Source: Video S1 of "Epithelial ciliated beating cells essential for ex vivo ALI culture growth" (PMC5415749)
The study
The authors took endobronchial biopsies from adult controls, smokers, and patients with asthma or COPD. They dissociated the tissue, expanded the cells as monolayers, then grew them at an air-liquid interface for 28 days. They recorded patient, procedure and sample features to ask which were associated with a successful culture, meaning a pseudostratified epithelium with at least basal, ciliated and goblet cells.

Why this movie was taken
It documents cells obtained from a biopsy sample, as viewed by light microscopy at the outset of the procedure, before monolayer culture. It is a single panel of living human cells; no stain or fluorescent marker is described for this movie, so grey levels reflect only how the cells transmit light. The donor's group and any treatment are not stated. The file has 55 frames; the frame interval, real duration, magnification and scale are not given, and no clock or scale bar is visible in the supplied frames.

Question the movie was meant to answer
What kinds of cells are present in the biopsy sample, and what activity, if any, do they show?

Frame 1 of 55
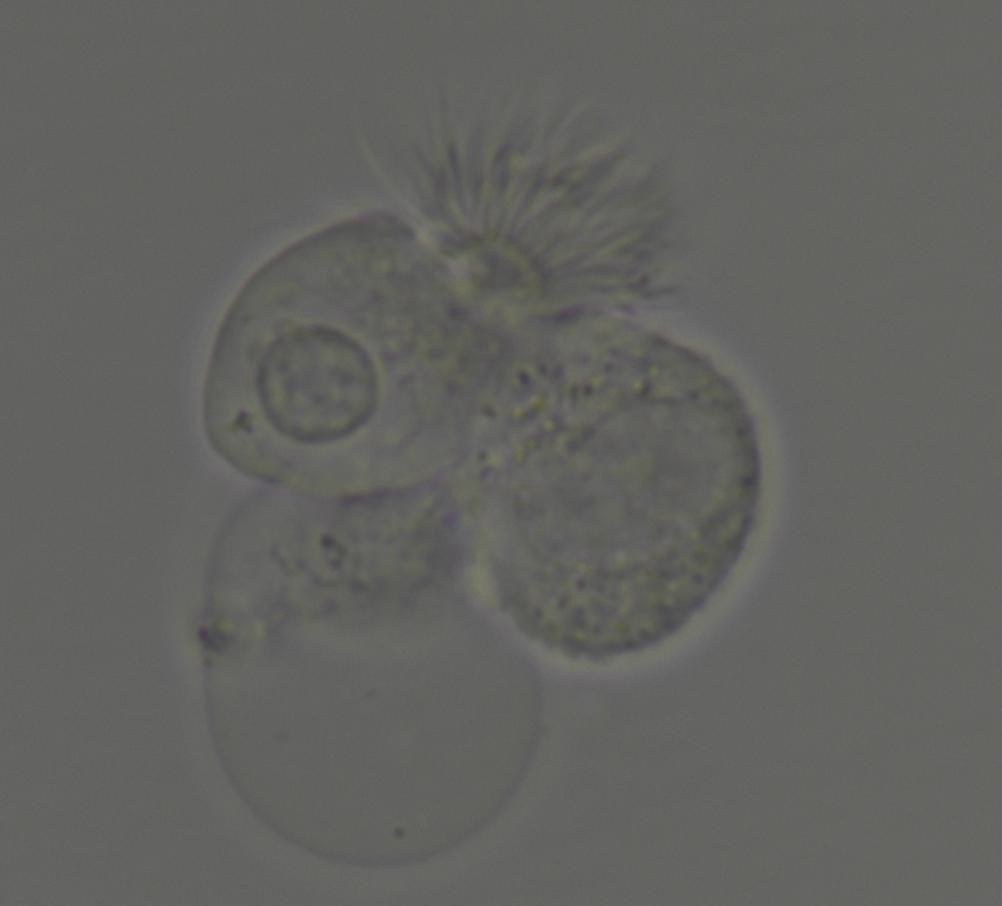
This is a small clump of human bronchial epithelial cells freed from a biopsy, still attached to one another but no longer part of a sheet. In the intact airway, basal cells anchor and renew the epithelium, goblet cells secrete mucus, and ciliated cells move that mucus toward the throat. Each ciliated cell carries many motile cilia, whose axonemal dynein uses ATP to slide microtubule doublets and bend the shaft. The movie asks which cells survived sampling and whether they are active, and ciliary beating would be direct evidence of a working, energised cell.

At least one cell is ciliated: a dense tuft fans out from a small apical dome wedged between two rounded cell bodies, though overlap hides which body owns it. The granular cell beside it looks compact and is probably intact; its granules alone do not make it a goblet cell. Its neighbour has pale cytoplasm and a sharply outlined nucleus, suggesting swelling. The lower cell has a huge, smooth, nearly organelle-free balloon, probably a bleb where membrane has lifted from the actin cortex after dissociation damage. The cilia point in different directions, but one frame cannot show whether they are beating.

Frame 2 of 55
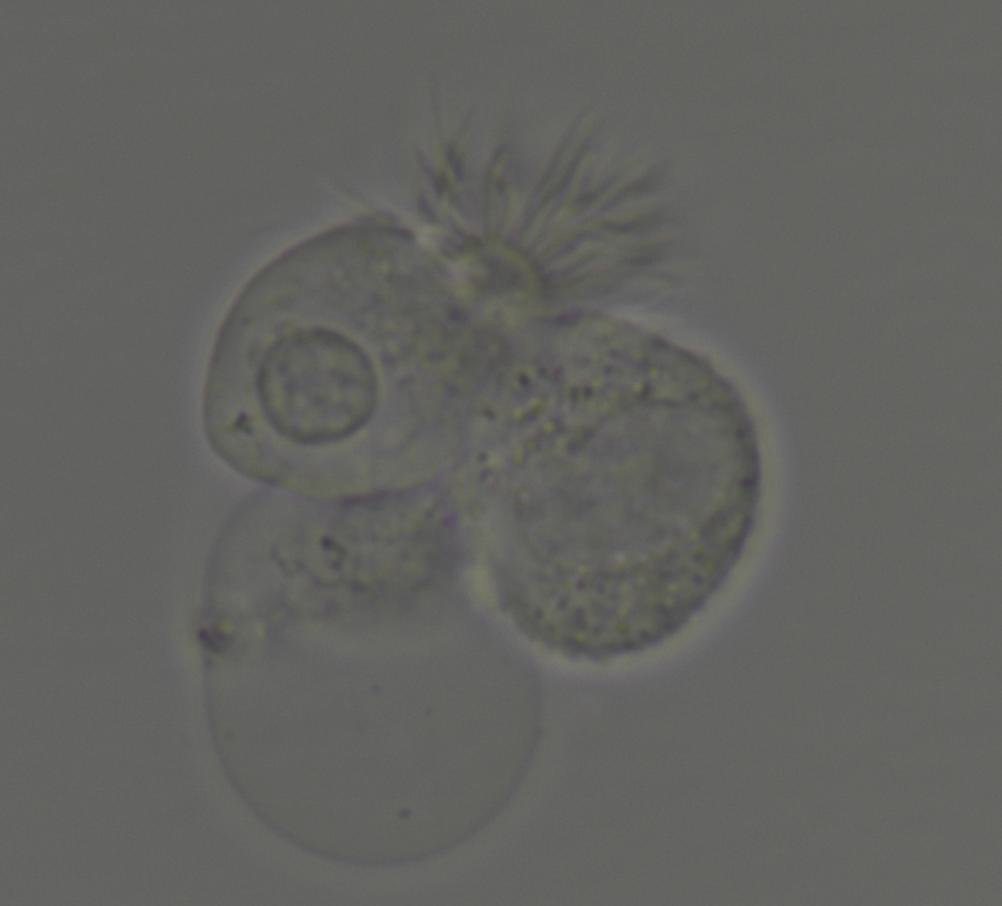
The cilia are moving: within one frame interval the tuft has rearranged while the cell bodies, nucleus and apical dome beneath it have barely shifted. The outermost cilia beside the pale cell now lie lower, towards its surface, and the rest have regrouped into separate bundles with gaps between them. Drift of the clump would have carried the cell bodies along, and simple flow should bend neighbouring shafts in a similar way, so active, dynein-driven bending is the best explanation. That implies the ciliated cell still has ATP and working axonemes. One interval cannot establish a rhythm, and beat frequency cannot be calculated without the frame interval.

Inside the balloon of the lower cell, tiny particles have changed position or gone in and out of focus, while the granules of the compact cell hold their pattern. The particles are probably jostled by Brownian motion in watery fluid with little cytoskeleton, which fits the bleb interpretation.

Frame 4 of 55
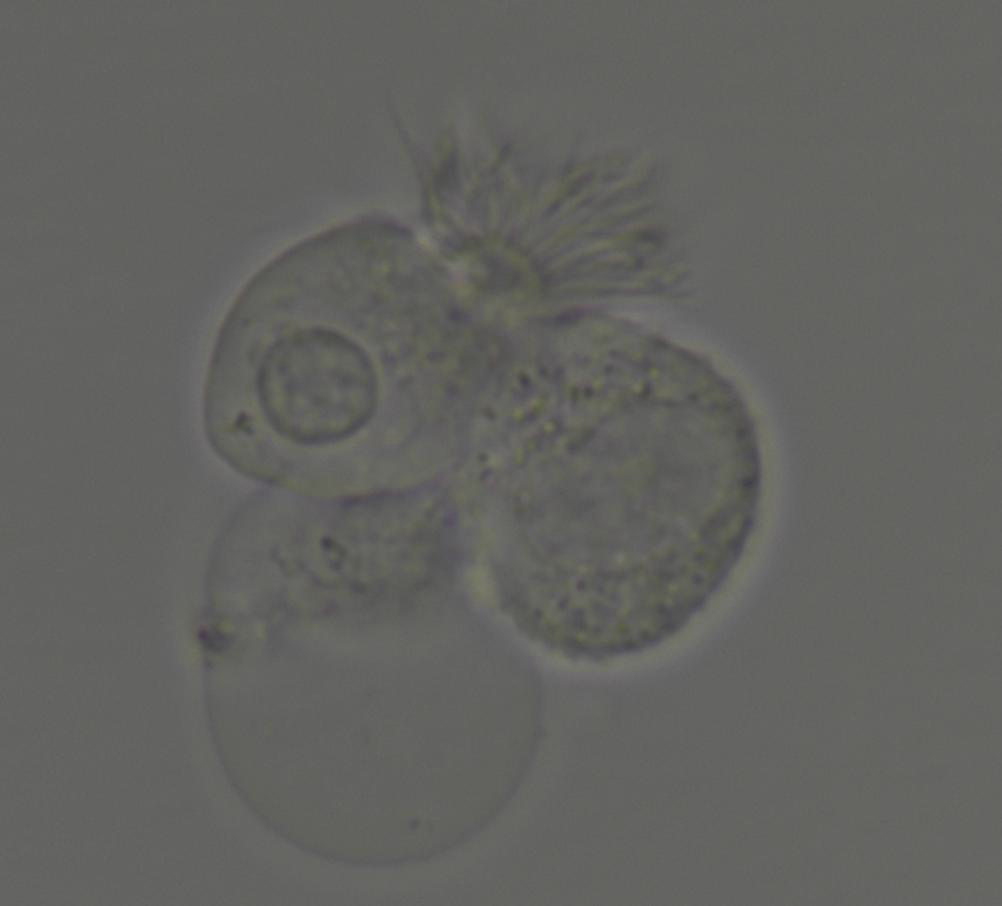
The ciliated cell keeps beating, and its cilia now reverse direction, which one interval could not show. The cilia that had dropped towards the pale cell rise again over the next two frames and stand clear of its surface, while their bases stay fixed on the dome. A shaft that swings down and comes back up fits dynein activity alternating between opposite sides of the axoneme, and steady flow would not produce it.

Neighbouring cilia also seem to act in groups. Midway, the tips of the central cilia fold together into a dense band, which has opened by the current frame as shafts above the granular cell spread into a straighter fan. Cilia in similar phase, coupled through the fluid between them, would probably do this, although overlap in projection could exaggerate the band. No wave direction can be read at this sampling.

The cell bodies are unchanged, and particles in the balloon still shift without a common direction, as expected for Brownian motion.

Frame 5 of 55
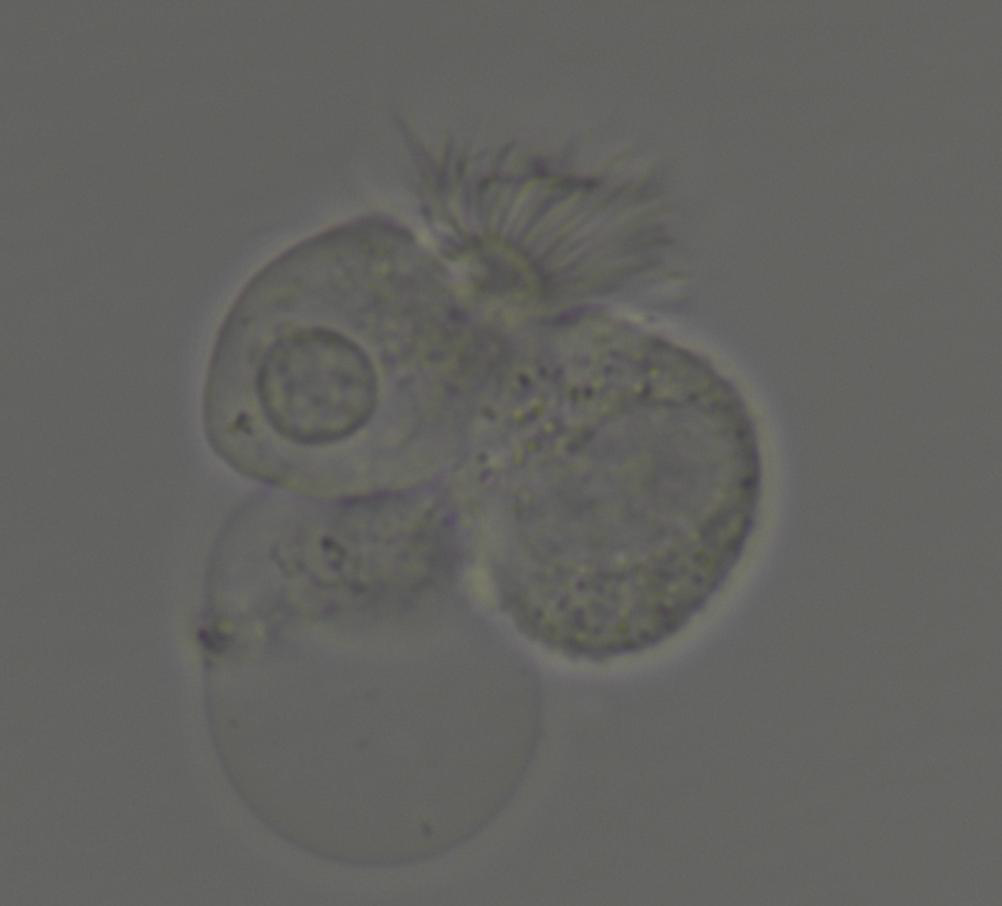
The ciliated cell folds the tips of its central cilia together again, so the dense band that had opened one frame ago has returned. Such a recurrence points to repeated bending cycles rather than a single twitch, though two appearances cannot set a period, and sparse sampling could disguise the true rate.

The lower shafts still radiate almost straight from the dome while their outer ends turn sideways into a shared line, so the bend now sits mainly toward the tips. Sliding between doublets is probably being converted into curvature there, with neighbouring cilia at a similar phase. A thin mucus strand catching the tips could also draw such a line, and without a stain I can't exclude it. The cilia over the granular cell have lost their crisp outlines, probably because they moved during the exposure or left the focal plane.

The cell bodies hold still, which confirms that the movement is confined to the cilia.

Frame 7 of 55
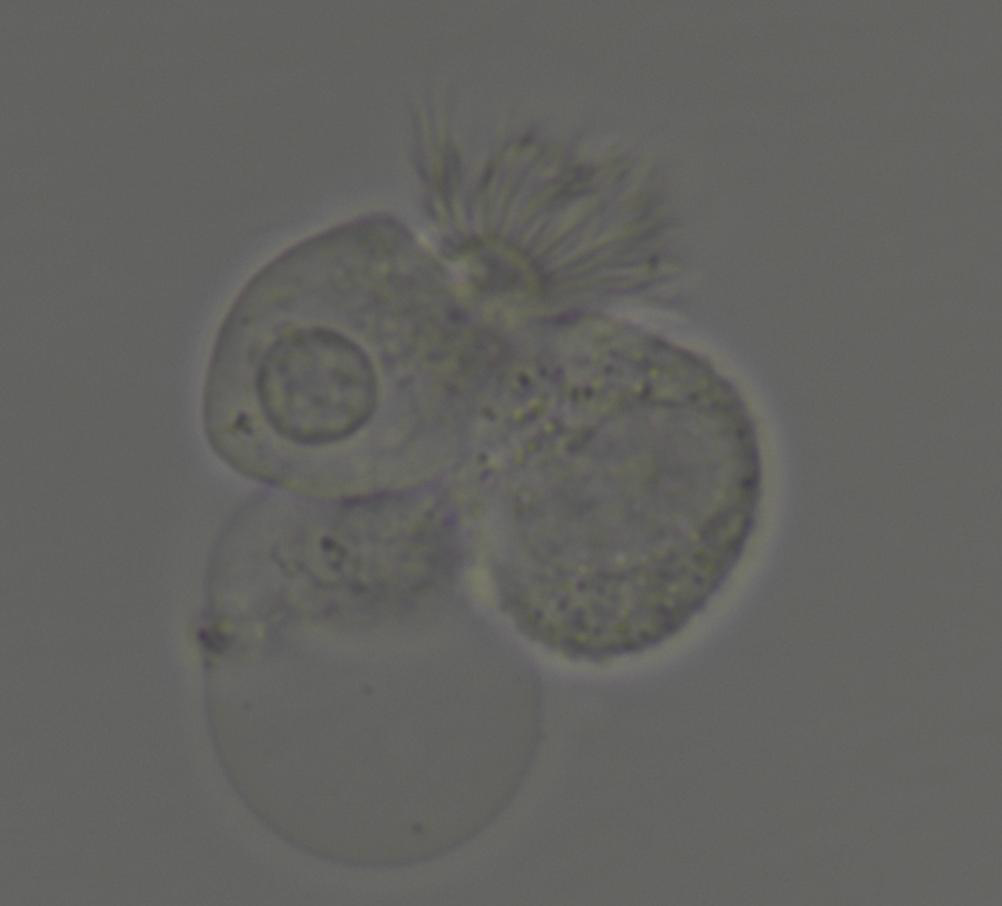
The ciliated cell runs through another part of its beat, and the dense band of tips dissolves within a single frame. The cilia first spread into an open fan, with the outermost ones leaning low and blurred over the pale cell. By the current frame those same outer cilia stand almost upright, set apart by a gap from the central group, whose tips now curve toward the granular cell. A mucus strand tying the tips together should have persisted or dragged the shafts as a unit, so the band was more likely many tips momentarily overlapping in a shared bend.

The gap suggests that the outer and central cilia are at different phases of the cycle. In intact airway such offsets form metachronal waves that carry mucus, but a lone tuft splayed over a dome can probably only stir the fluid.

The cilia over the granular cell are sharp again, so their earlier blur was temporary. The cell bodies and the balloon's outline are unchanged.

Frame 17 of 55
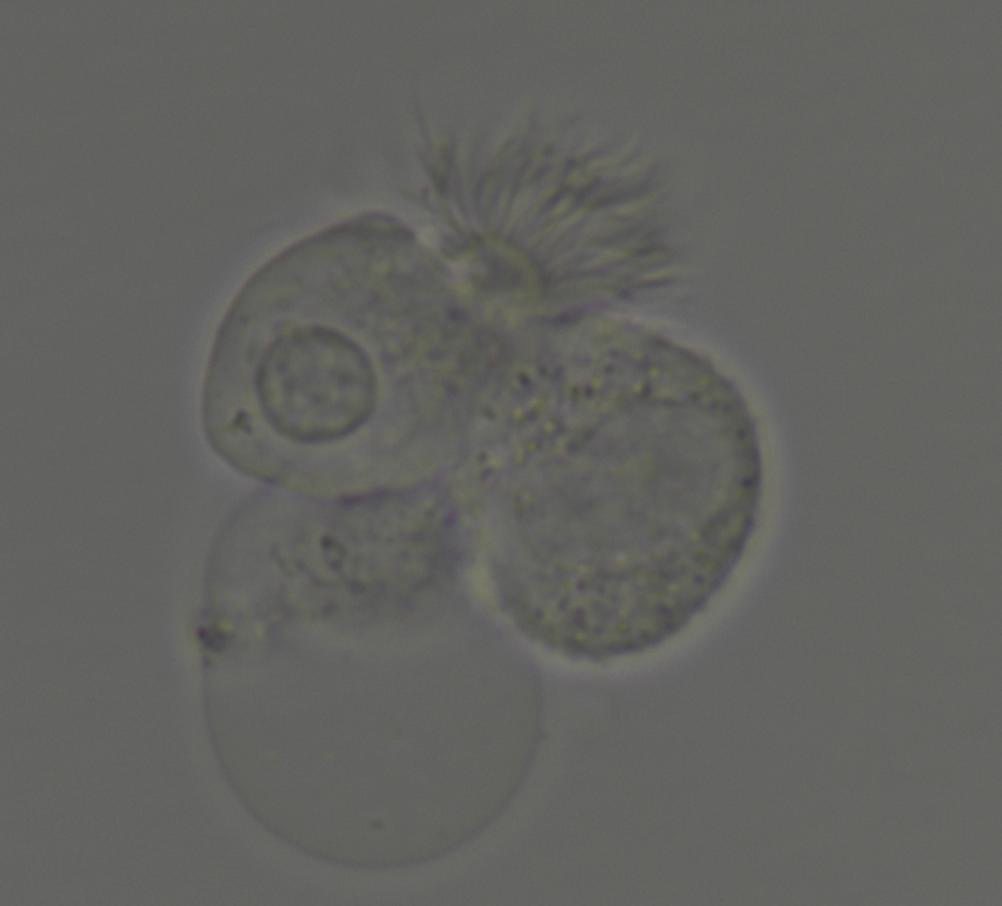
The ciliated cell is sustaining its beat: after several more cycles, its tuft still swings through the same range, with no sign of stalling or of cilia being shed. Between the two frames, the outer cilia repeatedly lean over the pale cell and recover, while the central tips again crowd together and separate. Continued motion requires ATP to keep reaching the dynein arms, so the ciliated cell is probably still making it, though the elapsed time is unknown.

The damaged-looking cells are not quite at rest. The balloon's free edge creeps outward, adding about half a per cent to its diameter, and the free edge of the pale cell moves outward slightly too. Its nucleus keeps its size, which argues against a magnification change and fits water entering cells that no longer control their volume well. In other cells, blebs retract within a minute or two once an actin cortex reforms beneath the membrane (PMC4632591); nothing here shows retraction. Two particles inside the balloon wander in opposing directions, which argues against one-way drift and fits Brownian motion, although weak internal circulation remains possible. The compact cell's granules keep their pattern.

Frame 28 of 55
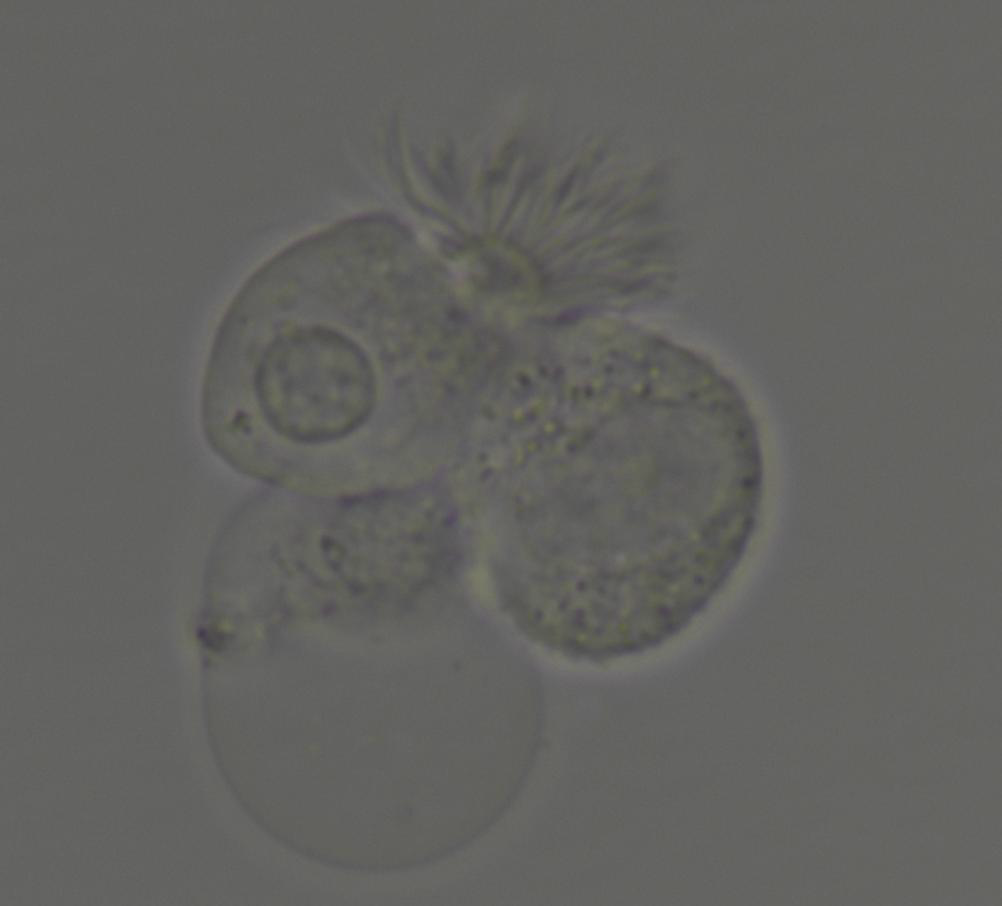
The ciliated cell is still beating at what looks like full range, so its energy supply and axonemes have held up through several more cycles. Its fan stays as dense as before, and its outer cilia keep alternating between leaning over the pale cell and standing clear of it. They now arc along much of their length, starting close to the dome, so bending is not confined to the tips, where I noted it earlier. In motile cilia generally, bends start near the base and travel outward; these frames fit that but cannot trace one bend or separate the power stroke from recovery.

The balloon goes on enlarging at about the same slow pace, another half per cent or so in diameter, and the pale cell's nucleus and free edge shift a little farther from the dome. The dome itself barely moves, so this is stretching within the clump rather than drift of the whole. The compact cell's granules keep almost exactly the same arrangement while the balloon's particles continue to shift, so its cytoplasm probably still restrains them, and no granule release is evident. Beating proves activity only in the ciliated cell; whether its neighbours are viable remains open.

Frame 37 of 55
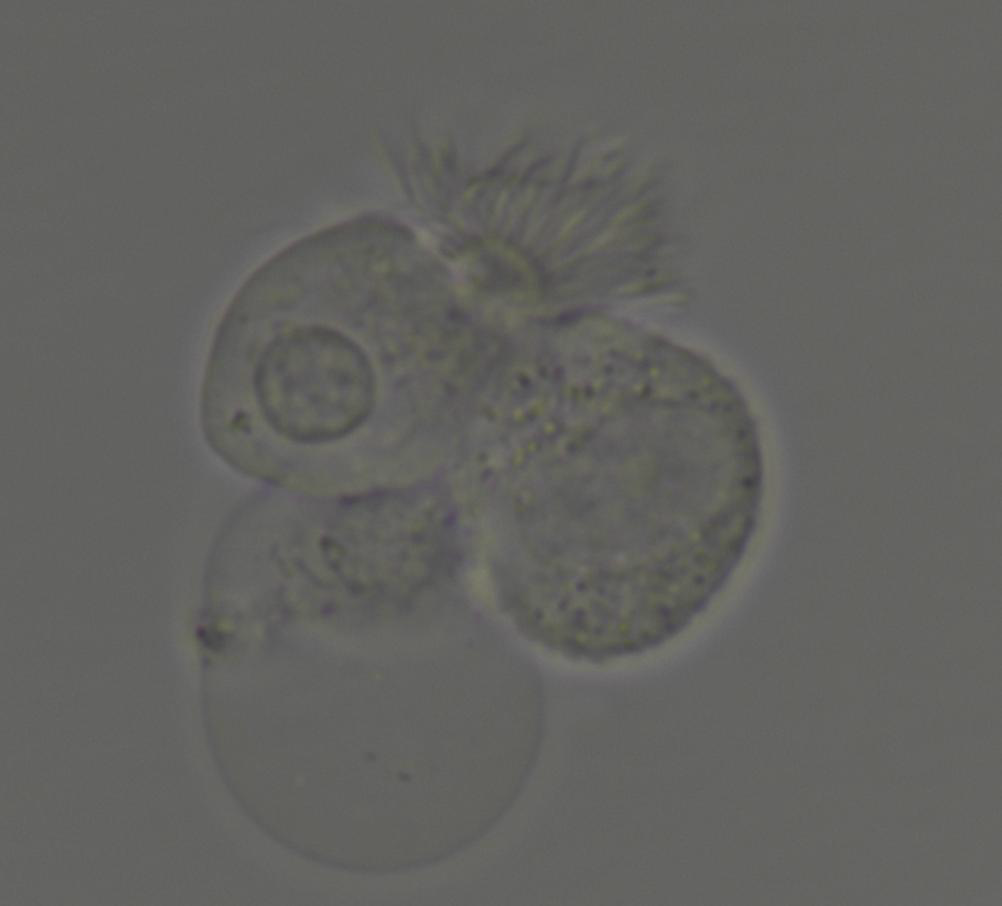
The ciliated cell is beating steadily, and part of its cycle now looks regular: the outer cilia lean over the pale cell, stand up and lean again roughly every third frame, and the cilia over the granular cell tend to repeat at the same interval. That regularity fits axonemes cycling continuously rather than failing or twitching. Sampling this sparse can alias a faster beat, so three frames is only an apparent period. Cilia brushed from healthy human noses beat at about 10 Hz on average (PMC7545929), so an ordinary video rate would make this plausible, but the rate isn't given.

The central cilia do not repeat as exactly. Their tips are crowded into a shared bend in the current frame but were spread at a similar outer-cilia position earlier, so the two groups probably shift slightly in relative phase, or the sampled phase is slipping.

The pale cell keeps its nucleus intact and the compact cell keeps its granule pattern. The balloon does not retract; its outline continues to creep outward by a fraction of a per cent, while particles inside it still wander in and out of focus.

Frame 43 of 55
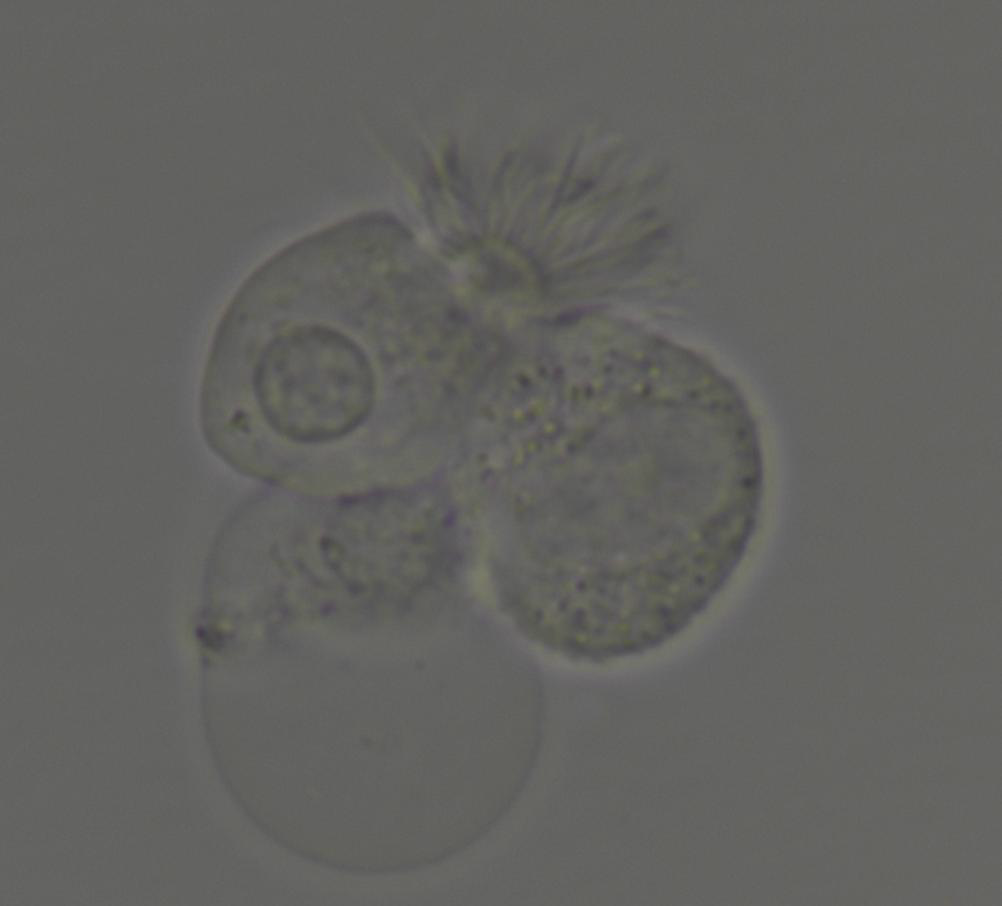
The ciliated cell keeps beating with no visible loss of reach or of cilia, and its apical dome stays in place as the shafts swing. The cilia's bases are therefore still firmly held, presumably by basal bodies docked in the apical cytoskeleton, so dissociation has spared their anchorage as well as their motors.

The apparent three-frame rhythm is now clearest in the cilia over the granular cell: their tips curl down toward its surface, then straighten, and both postures come back every third frame. The outer cilia beside the pale cell do not keep that interval as exactly; they alternate between standing, curling and leaning low without a fixed spacing. Cilia of one cell are therefore not all sampled at the same point of the same cycle. Their true rates could differ, or the outer group's cycle length could vary, and irregular sampled postures are not evidence of a faulty beat.

The compact cell shows no granule release or new blebbing. Particles still wander in the balloon, which expands very slightly without collapsing, so its membrane is probably still sealed.

